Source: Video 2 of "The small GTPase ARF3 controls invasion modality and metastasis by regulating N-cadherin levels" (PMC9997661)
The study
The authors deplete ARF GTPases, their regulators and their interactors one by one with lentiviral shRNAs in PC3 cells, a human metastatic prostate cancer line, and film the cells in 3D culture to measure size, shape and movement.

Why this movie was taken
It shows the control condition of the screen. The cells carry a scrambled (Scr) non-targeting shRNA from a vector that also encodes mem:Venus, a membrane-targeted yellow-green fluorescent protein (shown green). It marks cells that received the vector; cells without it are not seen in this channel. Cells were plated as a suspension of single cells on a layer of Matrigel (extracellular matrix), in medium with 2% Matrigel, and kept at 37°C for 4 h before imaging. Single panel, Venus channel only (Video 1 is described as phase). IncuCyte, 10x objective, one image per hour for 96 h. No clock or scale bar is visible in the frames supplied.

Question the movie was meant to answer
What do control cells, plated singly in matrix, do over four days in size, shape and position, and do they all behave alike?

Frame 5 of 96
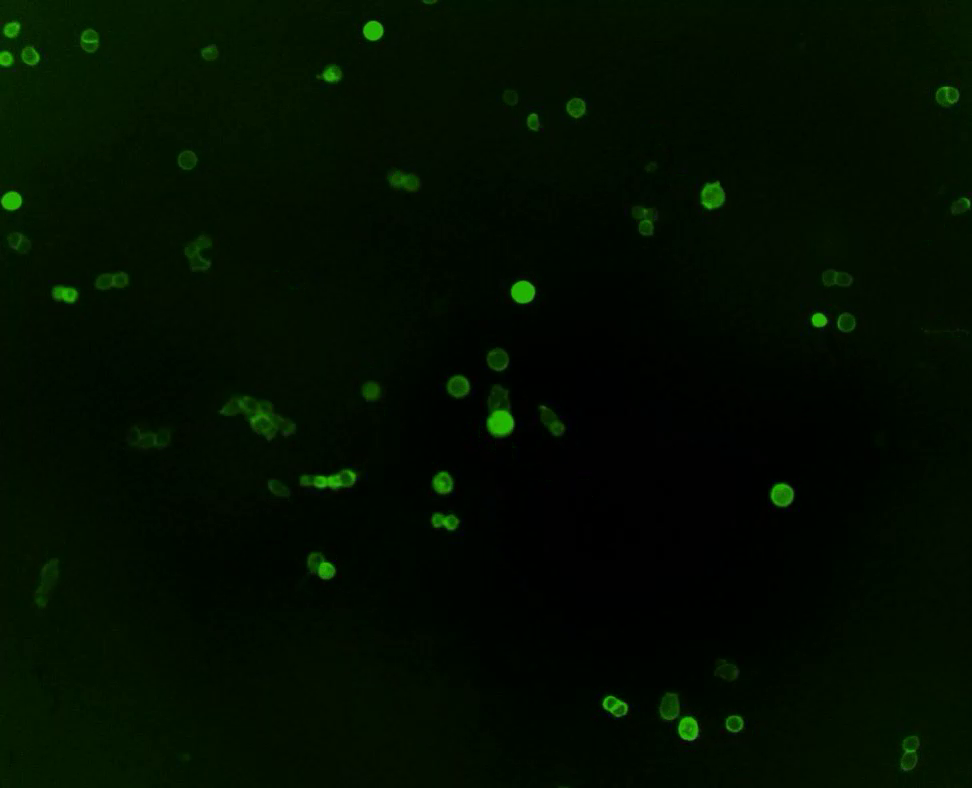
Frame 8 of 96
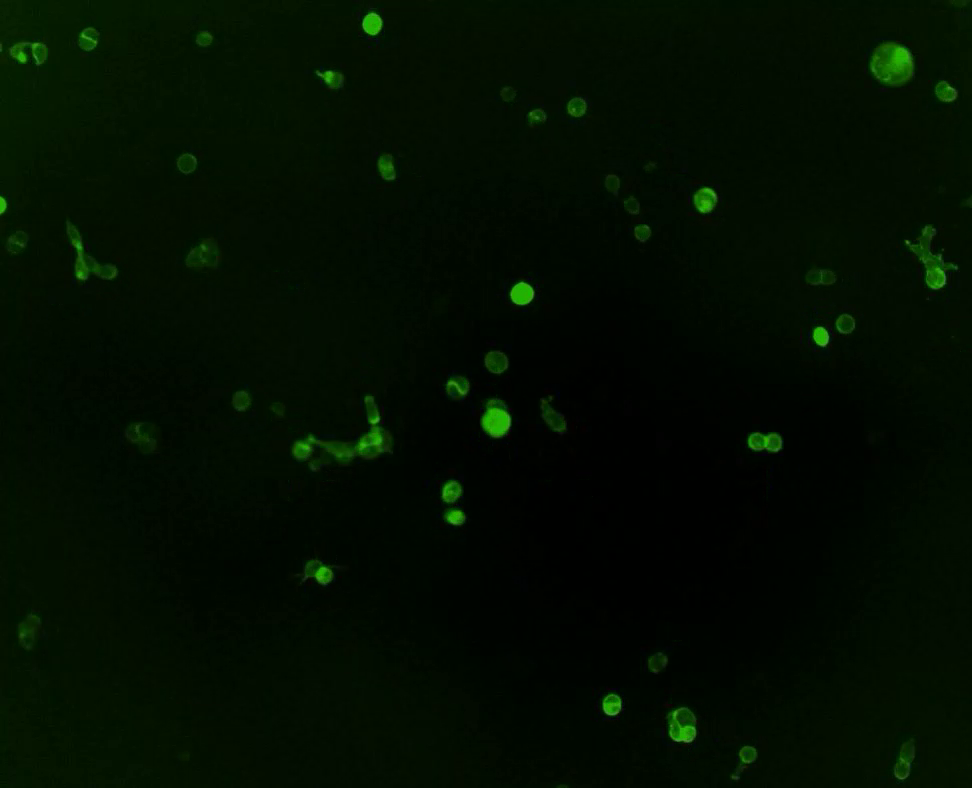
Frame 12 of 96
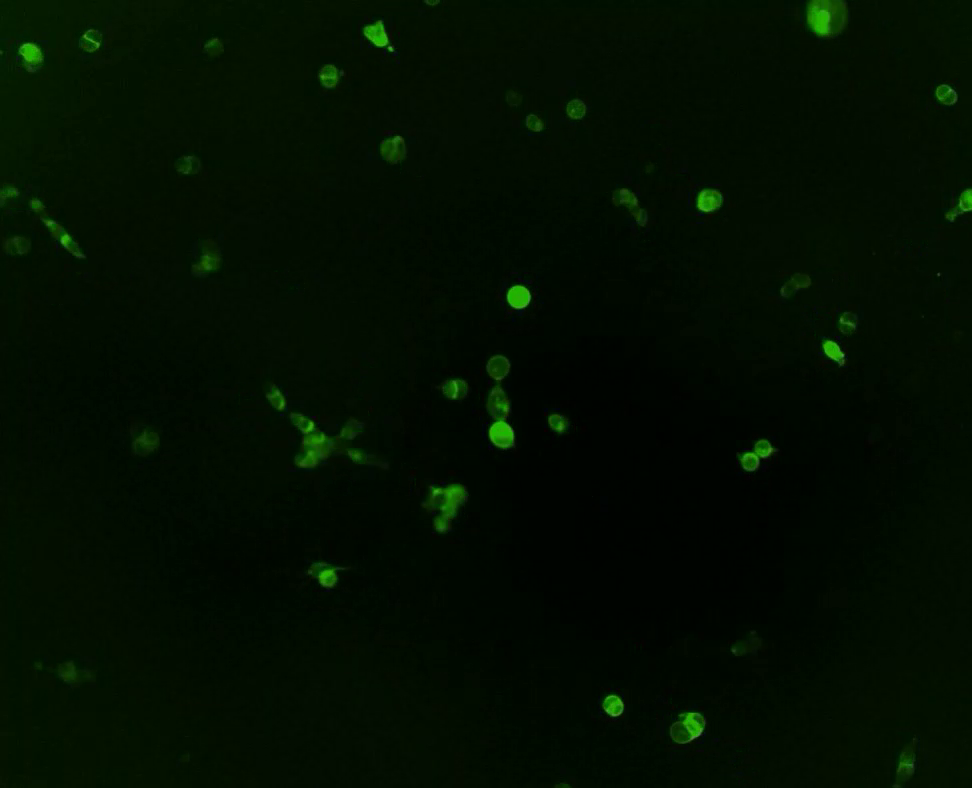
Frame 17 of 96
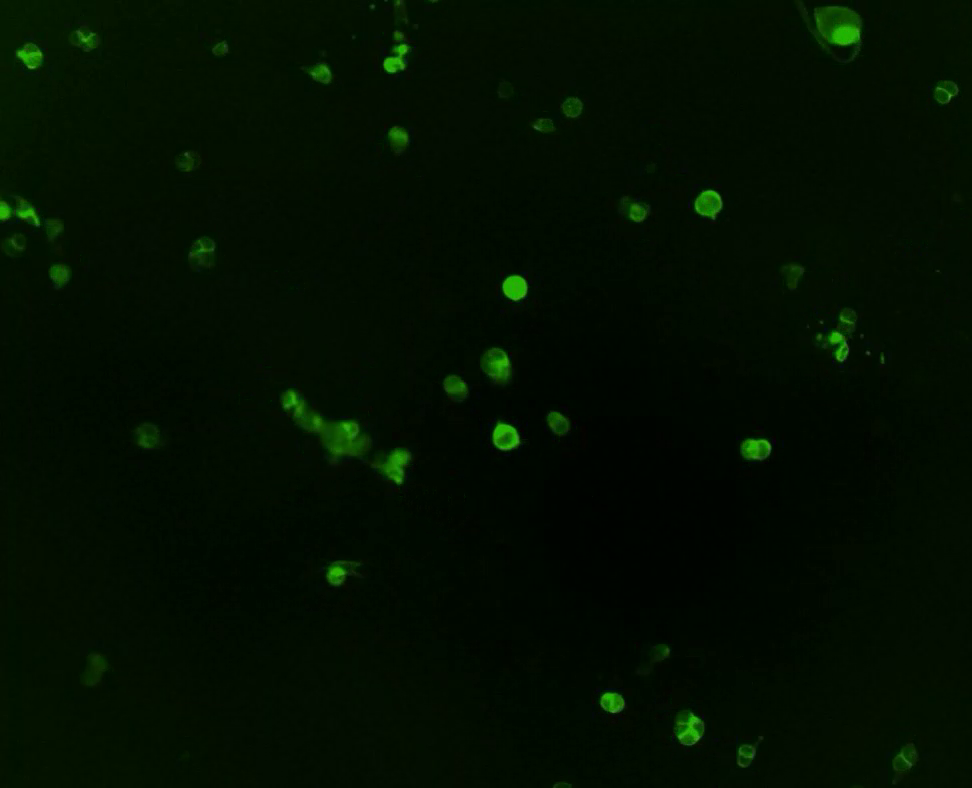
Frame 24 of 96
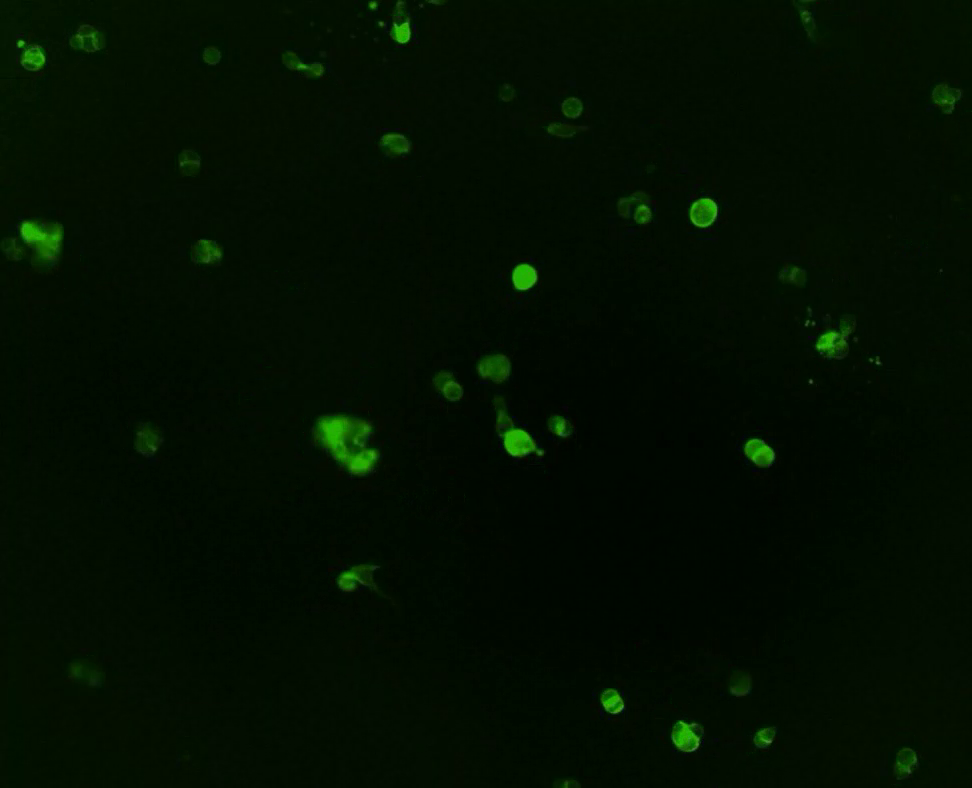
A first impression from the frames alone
Cell contact may license a dormant round cell to become the strand's leader. Seen: two similarly round, similarly bright cells start a few cell diameters apart. The lower one is met and circled by a dim motile doublet (about frames 3-14), then draws out a point (frame 11), changes from a solid disc to a rimmed body (frame 14), extends a process (frame 20) and later heads the strand. The upper one has no lasting labelled contact and stays round and solid until about frame 90. Inference: contact, or matrix remodelled by the crawling partner, may trigger matrix engagement and polarity. This is a natural comparison of only two cells, so chance or differing cell health is equally possible.

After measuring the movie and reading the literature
Round cancer cell extends after touching a neighbour
One round prostate cancer cell put out a process about eight hours after a crawling cell first touched it, but by eye 3 of 6 touched and 5 of 12 untouched round cells in the same field put out processes or moved, so touch as the trigger is not shown.

Whether touch licensed the lower cell cannot be decided here. The perturbation and multi-field tests are unavailable, and the count that could be made in this field shows no difference: 3 of 6 touched and 5 of 12 untouched round cells protruded or moved (Fisher p = 1.0).

The sequence itself is real in one cell. The lower cell is round and process-free in frames 1-2, is touched by a single crawling cell at frame 3, shows a point at 11, a forked process at 18 and a long one from 27, then fronts a three-cell chain. The phase movie shows the same order.

The chosen comparison is weak. Both cells are clipped: at frame 1 all of the upper cell's central disc and 87% of the lower's is at ceiling. The upper cell stays clipped, so its solid look is uninformative. Phase shows that it was not dormant: a faint trail at frames 23-33, a thin projection at 31-35 and elongation at 93, without a neighbour seen touching it. What differs is the size and persistence of the process.

The later claim, that the contacted cell heads the strand, holds to about frame 36 only. Bright signal then runs along the middle and rear, debris bursts from mid-strand at 40-43, and the cell cannot be followed.

Evidence cuts both ways. Against a contact trigger, lone cells 8, 37, 45 and 68 protrude or move, and a dim round cell bridged by the same crawler stays round to about frame 30. For it, two more round cells, 3 and 54, were process-free and elongated within about two to four hours of being touched, although both also show doublet shapes that suggest division. Long processes occur in 3 of 6 touched and 2 of 12 untouched cells, a post hoc split that is not significant. The dim bridged cell also joined the chain, which lengthened briefly at its end. Motile cells meet more neighbours, and the crawler had lain where the first point appeared, so reverse causation and track guidance remain open.

The source paper reports heterogeneity and state switching and prints this field in Fig. 1E, but no test of contact was found in the passages and figures read. The nearest paper, PMC3554680, already links contact and N-cadherin to PC3 migration in Matrigel; contact stimulation and free-edge protrusion are known in other cells. I judge this a single-cell anecdote consistent with a known idea, with ordinary heterogeneity the likelier explanation.

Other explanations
(a) Contact stimulates or polarizes L, about 30%. For: order in L, 3 and 54; L's process is on the free side, away from the partner above at frame 11; published contact-linked polarity. Against: 5 of 12 untouched cells also protrude or move; cells 29 and 42 do not respond promptly; motile cells meet more neighbours (reverse causation); cell 3 and 54 also show doublet shapes suggesting division.
(b) Tracks or retraction fibres left by the crawler guide L, about 10%. For: the crawler lay at L's lower right at frames 9-10, where L's point and thin fibres appear at 11. Against: fibres cannot be assigned to a cell at this resolution.
(c) U is damaged or arrested and a poor control, about 5% as sole explanation. For: no completed division seen in the frames viewed while many neighbours divide; label always clipped. Against: it moves, grows (phase area 661 to 817 px by frame 84) and elongates. Clipping explains part of the disc contrast, not the process.

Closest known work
PMC3554680, passages opened, nearest: PC3 in 3D Matrigel; states that PC3 cells migrated only when in contact with neighbours, clusters were faster and more persistent than singles (33 singles, 43 clusters), and N-cadherin knockdown blocked elongation and migration. Same: cell line, matrix, contact-linked motility. Differs: population data with perturbation rather than one cell's first protrusion; here some lone cells do move. Left as new: only the hour-by-hour order in one cell.
PMC7862658, passages opened: contact stimulation in fly myotubes; cites Thomas and Yamada 1992 (not opened) for isolated neural crest cells barely moving until contacted by migrating cells. Same idea, other cells.
PMC2913244, passages opened: N-cadherin contact lowers protrusion at the contact and raises Rac1 at the free edge in neural crest. Similar geometry, other cells.
PMC9997661, source paper, passages opened: state switching and N-cadherin in invasion, no such test found.

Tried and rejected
Hidden unlabelled contact for U: none seen in phase frames viewed. Brightness matching: defeated by clipping. Following L through the strand: lost after about frame 36. Contacted-versus-uncontacted count: no difference (3 of 6 vs 5 of 12, p = 1.0); unblinded, includes divisions, some cells leave the fixed crop, and most were viewed at sampled hours, so brief processes may be missed. The 'long process' split is post hoc. Automated phase tracking did not separate protrusion from division, so no automated rate is reported. Literature searches returned no description of this exact event.

